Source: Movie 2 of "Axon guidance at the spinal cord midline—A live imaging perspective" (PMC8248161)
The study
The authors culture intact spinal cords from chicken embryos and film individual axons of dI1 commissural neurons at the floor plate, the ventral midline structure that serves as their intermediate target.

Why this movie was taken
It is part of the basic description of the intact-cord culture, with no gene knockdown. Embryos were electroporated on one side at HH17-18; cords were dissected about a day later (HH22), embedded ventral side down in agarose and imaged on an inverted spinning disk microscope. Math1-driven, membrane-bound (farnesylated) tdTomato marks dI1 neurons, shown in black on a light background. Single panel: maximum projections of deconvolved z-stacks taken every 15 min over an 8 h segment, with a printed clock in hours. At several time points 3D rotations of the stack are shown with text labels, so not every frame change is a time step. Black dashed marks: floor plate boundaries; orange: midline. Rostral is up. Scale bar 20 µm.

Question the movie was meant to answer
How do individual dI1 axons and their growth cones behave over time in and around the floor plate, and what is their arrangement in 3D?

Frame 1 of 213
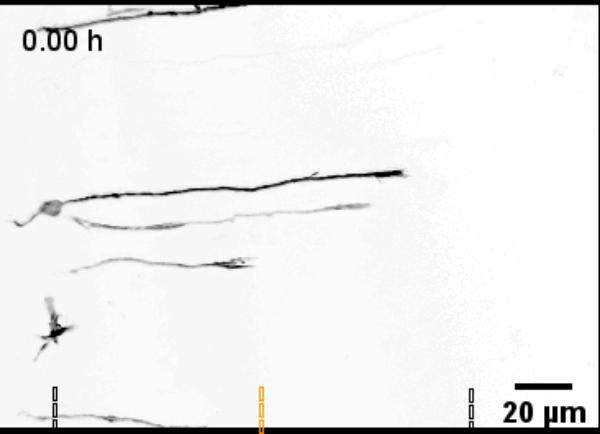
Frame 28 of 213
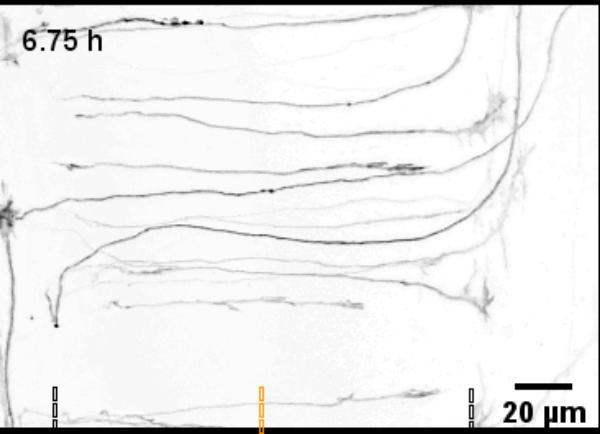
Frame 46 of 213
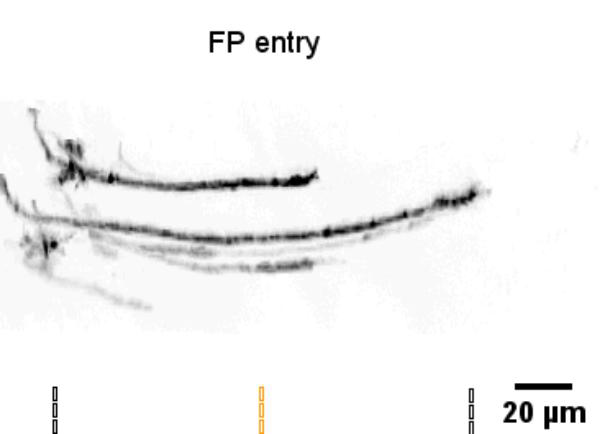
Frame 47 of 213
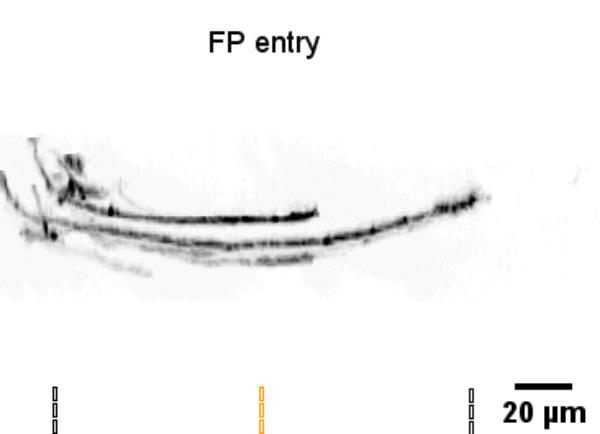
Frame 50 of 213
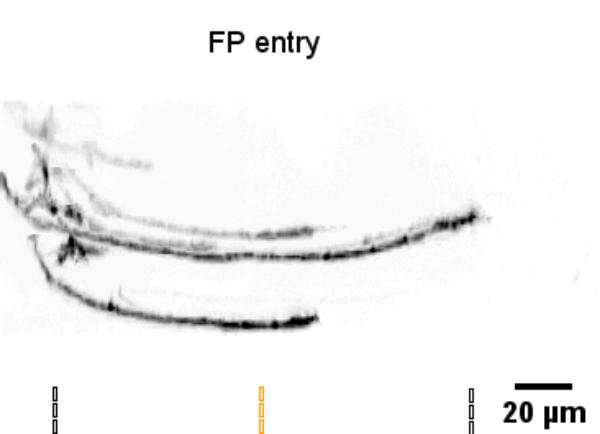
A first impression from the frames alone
An axon passes the midline, then withdraws to the entry half and ends in a dense bulb while a close neighbour crosses. The tip reaches about 30 µm past the midline by 2 h, becomes beaded and withdraws to about 20 µm short of it by 6.75 h. It recovers slightly and still ends in a compact swelling at 8 h. A weak axon on nearly the same path goes on to the exit. The local path was therefore permissive, and the failure probably belongs to this axon (damage, early gain of repellent sensitivity or lost adhesion). Withdrawal after midline passage in an unperturbed cord would make a useful baseline rate for knockdown studies.

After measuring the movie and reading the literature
An axon crosses the midline, then backs out
In a normal chick spinal cord, one of about ten filmed nerve fibres grew about 30 µm past the midline, then shrank back at roughly 11 µm per hour to about 20 µm before the midline and partly regrew, while two fibres beside it went on across; why it did so was not tested.

Commissural dI1 axons normally cross the chick floor plate in one forward run. Here 1 of about ten does not. What would explain it (light dose, injury reporter, receptor state, raw z-stack) could not be tested, so the cause stays open.

The most rostral bright axon is past the midline when its tip comes into view at 0.5 h and reaches about 31-32 µm beyond it at 1.75-2 h, though the tip runs close to the top edge until then. It shortens steadily for 4.75 h, at about 11 µm/h, to about 21 µm short of the midline. It regrows about 17 µm in an hour and falls back slightly to a compact swelling 9 µm short of the midline at 8 h. Kymographs show no other sustained backward track in this movie.

The clearest beading comes about an hour after withdrawal starts, and the tip later advances again. This fits retraction with partial recovery better than breakdown of a dying axon. Some measurements speak the other way: the beading index also rose briefly in a window on another axon, total signal fell more than a neighbouring shaft faded, and a few detached puncta lie near the tip. Mild injury is therefore a live cause. Depth is not an explanation: the swelling and a bead on a crossing axon are level within the error of the fit.

Two of two neighbouring processes went on to the exit in the same strip. The strip was passable to them; that the failure belongs to this axon is inference. The reversal coincides within 15 min with a faint process appearing at the tip. That process might be a follower, or this axon's own distal part while only a bright mass moved back. Later frames show it offset from the bright tip, but the two cannot be separated before 2.25 h.

None of five other movies shows a comparable event, three sampled by eye only. Movie 1 appears to show the same cord, cropped just below this axon.

The paper passages read do not report it. They describe retraction of split branches and, after Fzd3 knockdown, at the exit; say axons did not pause; and time only completed crossings. Figures 3, 7 and 9 show no withdrawal; the other figures, including 6 and 8, were not opened because calls ran out. Turning back is known in PlexinA1 mutants. What remains new is small: one main shaft, in one unperturbed cord, withdrawing across the midline. It is a reminder to count failed crossings, not evidence of a rate or a mechanism.

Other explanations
A. Rivals to a real retraction:
1. A bright membrane mass moves back along an axon whose faint distal part goes on to the exit (about 12%). For: the faint process appears at the bright tip as withdrawal begins and is collinear with it. Against: from 4.75 to 6.5 h the faint line is offset from the bright tip, with a gap in several frames. A separate faint shaft cannot be seen under the bright one before 2.25 h, so it is not excluded. This is the first reader's own refutation test and it could not be settled.
2. Projection, drift or field-edge artefact (about 5%). For: the tip is near the top edge until about 1.75 h. Against: after that the tip is in view, other axons do not move back, the clock is continuous.
B. Causes, if real (all untested; rough shares):
3. Injury, phototoxicity or early degeneration (about 35%). For: beads, ragged tip, falling signal, a few detached puncta dorsal to the commissure near the tip at 5.25 and 8 h. Against: the clearest beading follows withdrawal by about 1 h, the tip regrows, neighbours under the same light advance. Faint specks are also present at 3.5 h and one 8 h punctum lies far from the tip, so shedding is weak evidence.
4. Premature repellent sensitivity or lost adhesion (about 20%). For: reversal is just past the midline. Against: no receptor data; withdrawal continues well into the entry half.
5. Contact with a follower (about 10%). For: overtaken within 15 min of reversal; touched at 4.5 h and speed then 13.6 against 10.9 µm/h. Against: that difference is small; no other axon in the kymographs withdrew.
6. Unknown sporadic failure (the rest).

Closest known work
Nearest opened: PMC8248161 (source; passages read): retraction of one branch after splitting, and transient retraction/re-extension at the exit after Fzd3 knockdown. Same: backward movement of dI1 processes in this culture. Left as new: one main shaft in an unperturbed cord withdrawing about 52 µm across the midline.
PMC7775108 (opened, passages read): commissural axons turn back or recross when PlexinA1 cannot respond to SlitC. Differs: turning of a growing axon in mutants, not withdrawal along its own path in a control.
PMC3507651 (opened, passages on retract/stall/time-lapse): zebrafish CoPA crossing; no matching retraction in what was returned.
PMC3907036 (abstract opening only): loss of XMAP215 in Xenopus leads to actomyosin-driven axon retraction; retraction of growing axons is a known kind of event.
PMC3104994 (abstract opening only): says stalling in the floor plate has been reported in Slit/Robo mutants.
Godement 1994 and Sretavan & Reichardt 1993 (cited in the source, not read): behaviour at the optic chiasm; they may describe similar retractions.
Searches found no report of this exact event, but cover only titles and abstracts of open papers.

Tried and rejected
Depth escape: 3D rotation fit gave no resolved depth difference from a crossing axon.
Later fate: movie 1 appears to be the same cord and runs to 24 h, but is cropped just caudal to this axon.
Total intensity as a degeneration measure: fell from about 140,000 to 38,000 units, but growth cones of neighbours leave the window and there is general fading, so not decisive.
Contact trigger: 10.9 µm/h before and 13.6 after the second contact; too small a change to decide from one axon.
Shed puncta: suggestive only, because specks exist earlier and elsewhere.
Automatic tracking of the swelling in the rotation failed; a per-frame darkest-row list was used for the fit.
Could not be run: light-dose comparison, injury reporter, raw z-stack check of the distal segment, longer film.

